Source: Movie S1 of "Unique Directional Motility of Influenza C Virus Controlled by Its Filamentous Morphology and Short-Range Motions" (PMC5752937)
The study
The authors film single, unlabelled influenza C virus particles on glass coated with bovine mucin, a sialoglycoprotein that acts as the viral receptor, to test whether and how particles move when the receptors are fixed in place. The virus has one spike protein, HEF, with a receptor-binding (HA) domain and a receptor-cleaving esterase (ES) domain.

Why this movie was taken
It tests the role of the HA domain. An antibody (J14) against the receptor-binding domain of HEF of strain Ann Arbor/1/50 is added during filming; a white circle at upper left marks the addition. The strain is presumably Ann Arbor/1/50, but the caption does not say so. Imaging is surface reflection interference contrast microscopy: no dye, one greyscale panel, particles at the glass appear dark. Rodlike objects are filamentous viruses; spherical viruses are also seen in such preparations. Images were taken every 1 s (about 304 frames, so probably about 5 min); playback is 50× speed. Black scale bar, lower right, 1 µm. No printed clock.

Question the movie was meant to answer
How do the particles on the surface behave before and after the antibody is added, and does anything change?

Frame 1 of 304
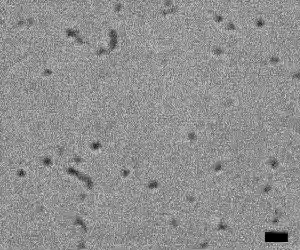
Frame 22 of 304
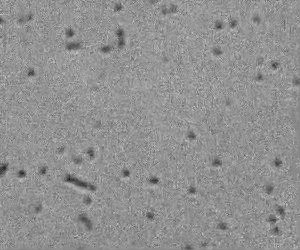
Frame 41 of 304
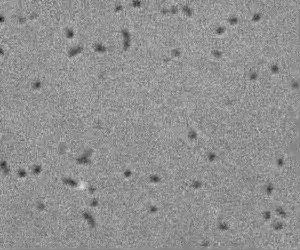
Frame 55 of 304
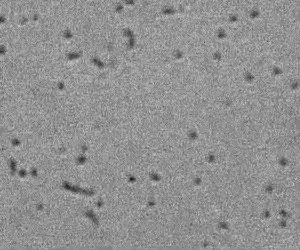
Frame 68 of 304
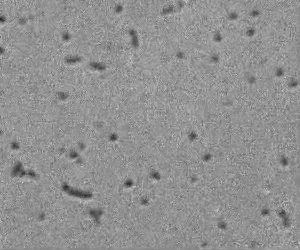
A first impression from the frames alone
A filament travels broadside in a nearly straight line at near-constant speed for about 165 s. Seen: followed across the contact sheets, this upright rod moves steadily to the right, across its own long axis, by about 2.2 µm between frames 1 and 165. That is about 13 nm/s by eye against the scale bar, with no reversal and only brief tilts. Virions that stay static from frame 1 to the end hold their places, so stage drift is excluded. The notes recorded this sideways motion only in short windows and left directed travel unresolved. Established: random bond exchange gives displacement that grows with the square root of time, whereas this path looks linear in time. Inference: the filament probably rolls about its long axis, with HEF breaking bonds and removing receptor behind while forming bonds ahead. The deacetylated strip it leaves would discourage reversal, so a rod can act as a self-steering burnt-bridge roller. Sliding without rotation would look the same here.

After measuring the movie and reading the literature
Rod-shaped flu C virus moves sideways, steadily
A rod-shaped influenza C virus does travel sideways in a nearly straight line at about 13 nanometres per second until antibody is added, but this is the main published result of the source paper, which marks this very particle in a figure and draws the same explanation.

Two tests the mechanism needs could not be run: no movie shows the receptors, and nothing marks one side of a rod. Cause and rotation are therefore inferred.

The observation is right. The upright filament near the top of Movie S1 moves sideways by about 2.2 µm in 160 s. In frames 26-168 its position is linear in time at 13.3 nm/s (R² 0.998), with 1750 nm travelled across the long axis and 363 nm along it; 0 of 28 five-second steps go backward, and the exponent across the axis is 1.97. Five of seven static virions shift only one or two pixels, mostly the other way. After anti-HA the rod slows and is lost near frame 190.

It repeats in 7 of 8 filaments measured. In S1, 3 of 4 rods move mainly across their axis, in different directions; the fourth, a short one, does not clearly do so (56°, ratio 1.2). One filament each in S3, S4 and S5 gives median angles of 80°, 74° and 84°. In S2 one rod goes broadside at about 11.6 nm/s, then 2.7, then 0.6 nm/s or less after the anti-esterase antibody, though that antibody may hinder in other ways. The Taylor short rod in S8 flips and wanders, by eye, as Fig 5 shows. Most of these movies were chosen by the authors to show filaments.

Receptor removal behind the rod fits all this but is not seen. Rolling is not supported. A rigid bent rod of assumed 100 nm diameter should flip its bend within each 23 s turn; the bend instead stays centre-forward 91% of the time in S1 and 94% in S3. In S4 it is 77%, and in S5 only 54%; S1 also has a weak 27 s peak. So rolling is weakened, not excluded.

None of this is new. The abstract reports straight, directed, constant-rate motion. Fig 3 shows broadside rods at equal spacing, Fig 6 an exponent of 1.7. Figs 1D and 7 draw a rod moving broadside with a cleared receptor strip behind it. Fig 2C marks this very rod. The authors also argued against simple rolling, because a J-bent filament kept going straight. The nearest other work has influenza A filaments moving away from their NA-rich pole, and another paper leaves lateral rolling open.

What remains is body-frame numbers and a bow near the resolution limit. It is a correct rediscovery of the paper's headline, so the score is low.

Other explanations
1. Broadside rolling about the long axis (the first reader's version), as mode of movement: about 0.35. For: geometry; sign-changing bow in S5. Against: persistent bow in S1 and S3; the paper's J-bent filament that keeps going straight.
2. Sliding or crawling by bond exchange without net rotation: about 0.5. For: the same two facts. Direct evidence: none. The rest is mixed or undecided.
3. Unbiased random bond exchange: under 0.02. Exponent 1.97 and 0 of 28 backward steps for the named rod.
4. Stage drift or flow: under 0.01. Static particles move about 1 px the other way; rods in the same field go right and down.
5. Head-to-tail ratchet as in influenza A filaments with polarised NA: under 0.03 for this rod. Rod D's along-axis component is not explained.
6. Pre-existing mucin gradient: about 0.03; different headings argue against it.

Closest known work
Nearest: PMC5752937 (opened, the source): same virus, same particle, same straight constant-speed motion, same receptor-depletion explanation; it argues against simple rolling. Left as new: only the body-frame numbers and a weak forward bow.
PMC6516830 (passages opened): influenza A filaments move persistently away from their NA-rich pole and leave a cleaved trail. Same ratchet idea, but tied to polarity along the rod. It cites the source paper for receptor destruction preventing retracing.
PMC6107293 (passages opened): NA-driven rolling of spherical influenza A inferred by biolayer interferometry; leaves lateral rolling, crawling or caterpillar motion of filaments open.
PMC5366856 (passages opened): influenza A moves as a random walk with crawling and gliding. The contrast case.
PMC10214370 (passages opened): influenza motility on receptor-density gradients, with a bias to higher density expected; not filament-specific.
PMC10891099 (abstract in search only): synthetic burnt-bridge protein motor with a spherical hub.

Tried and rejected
Drift or flow (rejected). Random walk (rejected for this rod). A rolling period in the bow signal: peaks at 27, 66, 44 s in S1 (the 27 s peak is near the predicted 23 s), 67, 78, 52 s in S3 (predicted 22 s) and 38 s in S5 (predicted 12 s) give no consistent match, so not accepted as rolling. First S2 track jumped to another particle and was discarded, then redone along hand-read positions. The late part of the long S1 rod gave only 6 frames and no usable angle. The Taylor rod in S8 was not tracked because its identity is ambiguous while it stands up.

